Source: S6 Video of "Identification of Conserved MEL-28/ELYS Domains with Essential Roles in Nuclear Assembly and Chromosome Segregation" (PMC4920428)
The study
The authors remove or mutate parts of MEL-28, a nucleoporin of C. elegans, fuse the versions to GFP, and follow where each one goes in living embryos. They do parallel work with the human protein.

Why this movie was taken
It compares full-length MEL-28 with a version lacking amino acids 1239–1728, a C-terminal stretch that includes one of two AT-hook motifs (a motif that binds AT-rich DNA). Both rows are gastrulating embryos seen by confocal microscopy: top, control with GFP::MEL-28; bottom, GFP::MEL-28 Δ1239–1728, made from a heat-shock promoter in embryos that also have untagged normal MEL-28. Left panels show GFP (white), which reports the fusion protein; right panels appear to be the matching transmitted-light (DIC) views. Red (top) and yellow (bottom) arrowheads point to examples of dividing cells. Frames were taken every 6.6 s (top) and 4.6 s (bottom) for 7.5 min; playback 60x. No clock or scale bar is visible in the frames seen.

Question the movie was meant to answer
Where is each version of the protein in non-dividing and dividing cells, and do the two differ?

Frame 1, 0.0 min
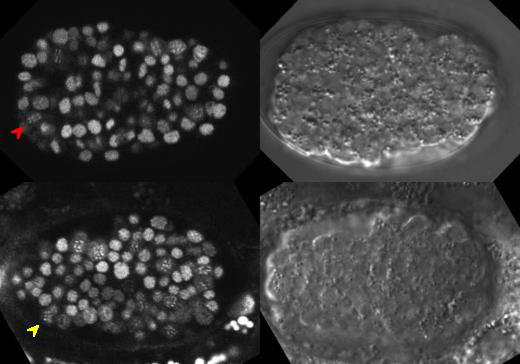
MEL-28/ELYS links nuclear pores to chromatin. Work elsewhere shows that it binds chromatin as mitosis ends and recruits other nucleoporins to rebuild pores. In C. elegans it sits at the nuclear envelope and on chromatin between divisions, then at kinetochores during mitosis, when the envelope and pores come apart. Gastrulating embryos suit this comparison because their many cells divide out of step, so one view samples several cell-cycle stages. The experiment asks whether residues 1239–1728, including one AT-hook, are needed for either location. The truncated protein shares each cell with normal MEL-28, so the test is where it can go, not whether it can support the embryo alone.

At the start, most cells in both embryos are in interphase, and both fusions fill their nuclei, leaving the cytoplasm dark. The truncated protein therefore still enters and stays in the nucleus; a distinct envelope rim is hard to judge at this resolution. Some cells, including the one marked in the truncation embryo, carry the fusion in dots or short bars, suggesting it is on condensing or aligned chromosomes, though one frame cannot stage them. The control's marked cell is dimmer and grainy. The truncation embryo is probably still inside its mother, whose gut granules probably autofluoresce beside it.

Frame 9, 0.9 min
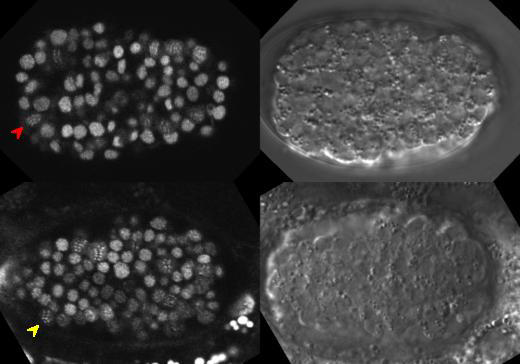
Control mitotic cells hold full-length MEL-28 on aligned chromosomes through this minute. Two cells along the upper edge, one in each half, keep two close, parallel bars whose spacing barely changes. A metaphase plate seen edge-on is more likely than anaphase: worm chromosomes are holocentric, and their kinetochores line both poleward faces of the plate. The marked cell becomes more distinct, with grains in roughly two lines, so it is probably aligning too.

The truncated fusion takes up the same paired arrangement. In the marked cell the dots fall into two short columns, and one of two dotted cells at the upper edge also shows paired rows, so residues 1239–1728 are probably not needed to reach kinetochores. A cell at the lower edge then behaves differently: its two sharp rows drift apart from about 0.7 min and lose about a quarter of their brightness by 0.9 min, while the cell around them stays equally bright. This is probably early anaphase with truncated protein leaving the chromosomes, though one cell cannot yet exclude a tilt out of focus. Most interphase nuclei stay filled in both embryos.

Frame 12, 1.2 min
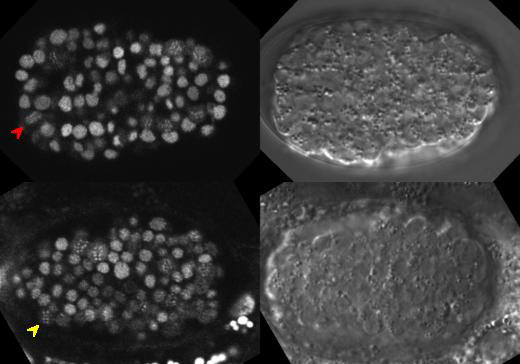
The first clear control anaphase begins, and full-length MEL-28 stays on the chromosomes. In the paired-bar cell at the upper edge of the right half, the bars part from about 1.0 min until their spacing is roughly half as wide again, becoming compact and slightly brighter. Farther along that edge, near the upper right end, a larger nucleus containing coarse bright strands, probably condensed prophase chromosomes, swells into a dimmer, mottled patch over about 20 s. Its envelope has probably become permeable, letting unbound MEL-28 spread while the chromosomes stand out; neighbouring nuclei stay bright, which argues against focus drift. The marked cell's signal forms a slanted band, consistent with a plate. In the left half, the paired bars at the upper edge do not separate.

In the truncation embryo, the lower-edge cell whose rows had parted becomes an even, dim patch with no bright chromosome sets. The truncated protein has therefore probably spread into the cytoplasm just when full-length protein strengthens on separating chromosomes. The marked cell keeps its two columns of dots, and the upper-edge cells change little.

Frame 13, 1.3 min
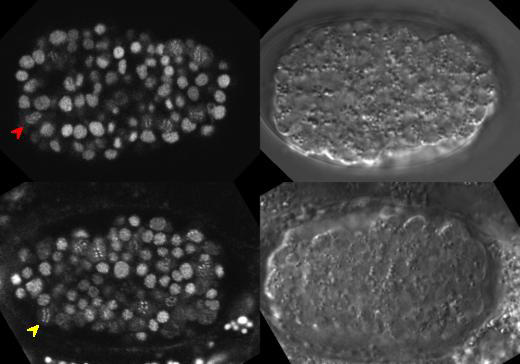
The truncated protein is now clearest in the arrangement expected at kinetochores. In the marked cell, two short, close parallel rows stand out, consistent with kinetochores on both poleward faces of an edge-on metaphase plate; their spacing is the same as just before, so this is not anaphase. A dotted cell at the upper edge also shows paired rows. Residues 1239–1728 therefore seem dispensable for this metaphase placement, at least alongside normal MEL-28. The sharpening itself is not timed progress, because many nuclei in this embryo change brightness and outline together, pointing to a shift in focal plane. A few nuclei now look ring-like, perhaps revealing truncated protein at the envelope.

In the control, the dividing cell at the upper edge of the right half moves further into anaphase. Its two sets stand more than twice as far apart as at metaphase, and both remain bright with full-length MEL-28. The marked cell keeps its slanted band, probably still before anaphase.

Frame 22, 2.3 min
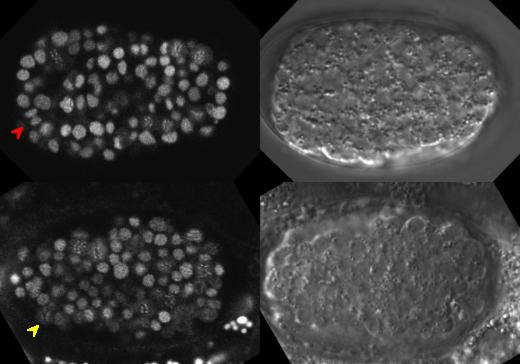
Both marked cells now appear to enter anaphase, and the two proteins part ways. In the control, the slanted band of full-length MEL-28 resolves over the last 20–30 s into two compact bars with a dark gap, and their brightness holds as they move apart. The neighbour along the upper edge that divided earlier carries two well-separated, bright sets. MEL-28 therefore stays with separating chromosomes; work on other species places ELYS binding to chromatin in anaphase, as the first step of pore reassembly [PMC7764596]. Near the upper right end, another control cell goes from grainy to barred, consistent with alignment.

In the truncation embryo, the marked cell's rows spread apart from about 2 min while their spots lose roughly a third of their brightness and the surrounding cell does not dim. The section is steady and neighbouring nuclei fade less, so the protein is probably leaving the chromosomes as they separate. Near the upper right end, a sharply bounded nucleus resolves its fusion into several bright strands, probably chromosomes condensing in late prophase; no plate has formed. Elsewhere, MEL-28 moves from the envelope to kinetochores as chromosomes condense [PMC10355831].

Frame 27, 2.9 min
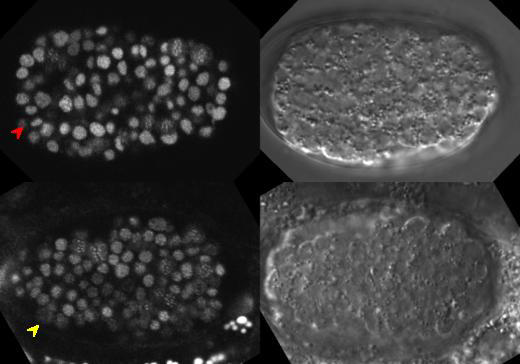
The two proteins now differ plainly in cells that have begun anaphase. In the control, the marked cell's two bars of full-length MEL-28 move further apart while staying compact and as bright as before, so the protein still travels with both chromosome sets. The spindle is probably elongating, and neither set has rounded into an interphase-like nucleus. Near the lower right edge, another plate tightens into a compact bright mass while a fainter one moves away, probably a further anaphase leaving the section. Mitotic cells near the upper right end keep bars and dots without separation.

In the truncation embryo, the marked cell's spread rows dissolve into a dim, nearly even patch. Its neighbours stay visible in an almost steady section until the end of the interval, so loss of focus or bleaching alone explains this poorly; release from the chromosomes is more likely. The two dotted cells at the upper edge keep short rows, fitting cells still before anaphase. The nucleus near the upper right end loses its crisp strands within a widening haze from about 2.6 min, probably as its envelope becomes permeable, although a focus shift follows immediately.

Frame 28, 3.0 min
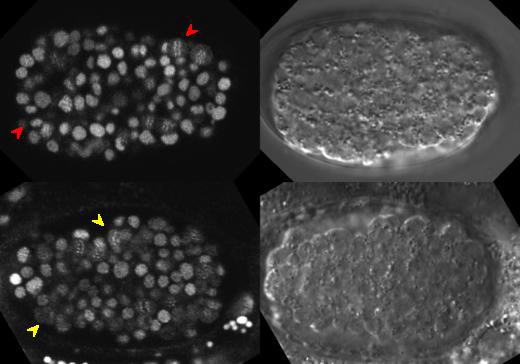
The truncation embryo's sudden change is mostly a new optical section, not a burst of cell-cycle progress. Brighter nuclei appear at its left end, others vanish, and the cell outlines in transmitted light shift too, all within seconds. The range of nuclear brightness may partly reflect uneven heat-shock expression, but focal depth alone could produce it.

The new plane samples the upper-edge mitotic cells differently. One shows the truncated fusion in two short, facing rows, as expected for kinetochores on both sides of a plate. The newly marked cell beside them has a grainy, elongated signal whose stage cannot be judged yet. Kinetochore-like placement without residues 1239–1728 therefore recurs in more than one section. The first marked cell is still a dim, even patch in the new plane, so no chromosome sets bearing truncated protein come into view there.

In the control, the newly marked cell near the upper right end still carries full-length MEL-28 in parallel bars without visible separation, so it is probably near metaphase. Its larger neighbour stays mottled, perhaps still in prometaphase. The first marked cell's two sets remain compact, bright and well apart, so full-length protein persists on them into late anaphase.

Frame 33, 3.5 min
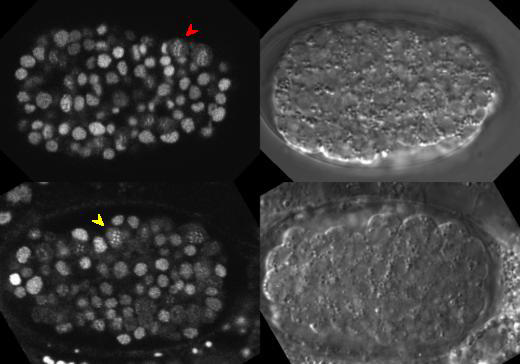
In both marked cells, chromosomes are still gathered before anaphase, and both fusions stay concentrated there. In the control, the large cell beside the marked one changes from a broad mottled patch to a narrower central band within a dim halo late in the interval. Its chromosomes are probably congressing to a plate, with the halo being MEL-28 spread into the surrounding cytoplasm. The marked cell keeps its bars without separation, so it remains probably in metaphase.

In the truncation embryo, the marked cell's grainy signal sharpens into two short, closely spaced rows of dots, and the cell near the upper right end shows a dotted cluster within a paler surround. Both fit truncated protein on condensed chromosomes or kinetochores, with some dispersed around them; focus drift prevents reading the sharpening as timed progress. In the lower half, another cell's paired rows move apart and fade until an even, pale patch fills its outline by 3.5 min. This again suggests that truncated protein leaves chromosomes as they separate, but the shifting section makes this example weaker. The first marked cell also stays pale, with no fusion regathering on chromosomes.

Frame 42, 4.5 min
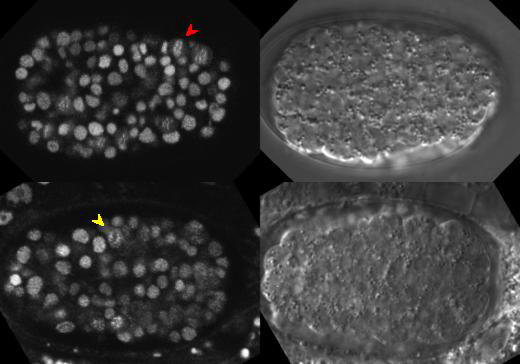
The truncation embryo's marked cell begins anaphase late in this interval. Its two rows keep a constant close spacing until about 4 min, then move to nearly twice that distance by 4.5 min and start to dim, while neighbouring nuclei hold their places in a now steady section. The protein has reached both kinetochore faces, but its hold appears to weaken as the chromosomes part.

In the control, two divisions show the contrasting behaviour. The cell at the upper edge of the left half, paired-barred since the start, separates its bars from about 3.6 min into two sets, and a plate near the lower edge does so around 4 min; both keep compact full-length MEL-28. The marked cell and its large neighbour hold bars within a halo, consistent with aligned chromosomes before anaphase.

Other cells in both embryos probably pass from late prophase into prometaphase. A control nucleus in the left half goes from bright and coarsely textured to a dimmer, broader patch of dots, and one of two adjacent truncation nuclei at the lower edge fades to a grainy cluster while its neighbour breaks into dots. Permeable envelopes would let unbound protein spread while the chromosome-bound pool remains; in this step the two versions look alike.

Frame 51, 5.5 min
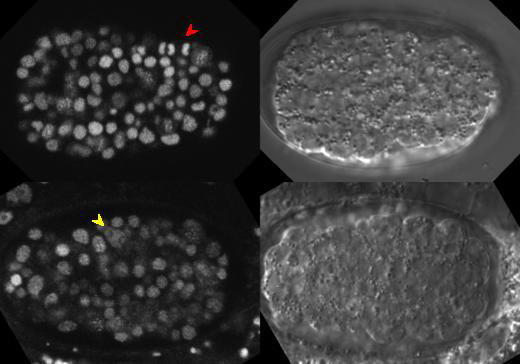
Both marked cells are now in anaphase, and only full-length MEL-28 stays on the chromosomes. In the control, close bars part from about 4.8 min, and within half a minute two compact, curved sets flank a dark gap. They brighten by about a tenth as the surrounding halo fades, so MEL-28 is probably being drawn from the cytoplasm onto the chromosomes, as expected before nuclei and pores are rebuilt. The large neighbour loses its central band to a round, dotted patch without parting, perhaps because its plate has tilted or left the section.

In the truncation embryo, the marked cell's parted rows remain visible as two facing arcs until about 4.9 min, then vanish into an even, pale patch by 5.1 min. The bright spots fall by more than a third between 4.2 and 5.1 min, while the cell's general signal and the adjacent nucleus hardly change. Truncated protein has therefore probably moved off the chromosomes into the cytoplasm, rather than bleached or gone out of focus. Without residues 1239–1728 it seems unable to keep hold of anaphase chromatin. The bright dotted nucleus at the lower edge also fades, consistent with continued envelope breakdown or a shift in focus.

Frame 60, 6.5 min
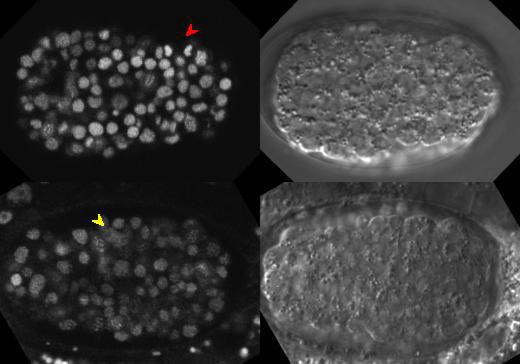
Control cells carry full-length MEL-28 through alignment and segregation. In the marked cell, the two chromosome sets move further apart and become compact, bright, curved masses, fitting late anaphase; any envelope re-formation cannot be resolved. Its large neighbour regains paired bars by about 6 min, supporting the earlier idea that its plate had only tilted or left the section. A central cell gathers from a mottled patch into parallel bars, probably chromosomes congressing with MEL-28 on both kinetochore faces. Near the lower edge, bars within a haze brighten and pull apart late in the interval, another anaphase with full-length protein retained.

In the truncation embryo, a brightly textured nucleus beside the marked cell quickly fades to a dim cluster of dots. Neighbouring nuclei change less, so its envelope is probably becoming permeable while chromosome-bound fusion remains. The marked cell, more than a minute past the parting of its rows, is still a pale, diffuse patch. The truncated protein has not gathered again on its daughter chromosomes, at a stage when the control's sets are among the brightest structures in the embryo.

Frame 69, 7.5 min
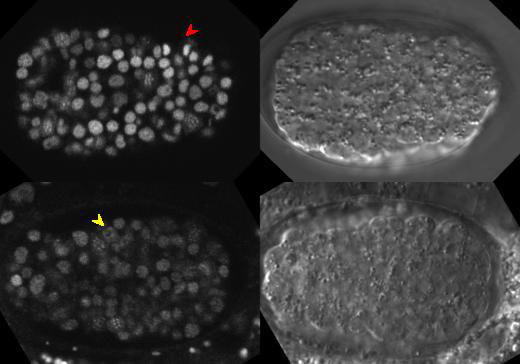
Another control division reaches anaphase. The large cell beside the marked one separates its paired bars into two compact masses between about 6.6 and 7.0 min, and full-length MEL-28 stays bright on both. Its envelope had become permeable at about 1 min, so roughly 5.5 min passed before its chromosomes separated. The marked cell's own sets remain bright and dense, so they have not visibly decondensed. The central cell keeps its close parallel bars, fitting a maintained metaphase plate. Near the lower right edge, a mottled nucleus fades to a broad, dotted patch, probably as its envelope becomes permeable.

In the truncation embryo, the marked cell's pale patch gives way to a small ring with a darker centre on one side from about 6.7 min, and a fainter arc on the other side. The ring appears just before the section shifts and persists afterwards. It is probably truncated protein returning at the rim of a re-forming daughter nucleus, about 2.5 min after its rows parted, with little inside on the chromatin; the sister is less certain.

Both versions therefore occupy interphase nuclei and metaphase kinetochore rows, but only the full-length protein is seen on separating chromosomes. Residues 1239–1728 seem to be needed to hold MEL-28 on anaphase chromatin, though bound truncated protein too faint to see is possible.

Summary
MEL-28 connects nuclear pores to chromatin and moves to kinetochores in mitosis. In both embryos most cells stay in interphase, with the fusion filling the nucleus, while others divide out of step. As cells enter mitosis, nuclear signal dims and becomes dotted (control at about 1 min, truncation at 4.5 and 5.7 min). The envelope is probably becoming permeable, leaving chromosome-bound protein visible. Both fusions then mark paired rows, as expected for holocentric kinetochores on both faces of the plate.

The versions part at anaphase. Full-length MEL-28 stays on both chromosome sets in every control division that can be followed, starting at about 1.0, 2.1, 3.6, 4, 4.8, 6.4 and 6.6 min; in several it brightens there as the halo fades. Truncated rows move apart and then dissolve into an even, pale patch, at about 0.7–1.0 min at the lower edge, 2–2.8 min in the first marked cell and 4.1–5.1 min in the second. A fourth case, at 3.0–3.5 min, coincides with a shifting section. In the second marked cell a faint ring appears from about 6.7 min, probably fusion returning at a daughter nucleus's rim.

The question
The movie largely answers it. In non-dividing cells both versions fill the nucleus (0.0 min). In metaphase both form kinetochore-like rows (truncated at 1.3 and 3.0 min; full-length at 0.9 and 4.5 min). They differ in anaphase: full-length MEL-28 coats separating chromosomes (1.3, 2.9, 5.5 and 7.1 min), whereas truncated protein disperses. Residues 1239–1728 therefore seem dispensable for nuclear entry and kinetochore placement, but needed to hold MEL-28 on anaphase chromatin, even with normal MEL-28 present. This fits other work: ELYS binds chromatin in anaphase through its AT-hook and another C-terminal region [PMC7764596], and MEL-28's N-terminal domains serve pores and kinetochores while its C terminus binds chromatin [PMC10355831].

Focus alone is a poor explanation, since spots fade by a third or more in steady sections while the cell's general signal holds. Limits: there is no chromosome marker, expression levels differ, and normal MEL-28 could outcompete the truncation for chromatin. Sections shift at 1.3, 3.0–3.6 and 6.8–7.0 min. An envelope rim cannot be compared reliably in interphase.

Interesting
1. The truncated protein leaves just as the full-length protein strengthens on chromosomes. Kinetochore and chromatin binding may be separate modes, with a handover at anaphase that needs residues 1239–1728. Moderate confidence. In a companion movie, fragment 846–1601 marks separating chromosomes while 846–1350 is spread through dividing cells. Test: image the truncation with a histone marker, with normal MEL-28 removed.

2. The ring in the second marked truncation cell appears about 2.5 min after its rows part, suggesting that the protein can rejoin the envelope without first coating chromatin. Low to moderate confidence: one faint ring and an uncertain sister. Test: follow both daughters in stacks with a second pore protein.

3. The large control cell takes about 5.5 min from envelope breakdown (about 1 min) to anaphase (about 6.6 min), and another control holds its plate for at least 3.6 min. The long-lived dotted rows in two truncation cells at the upper edge are therefore no evidence of delay. Test: time mitosis in matched lineages with and without heat shock.

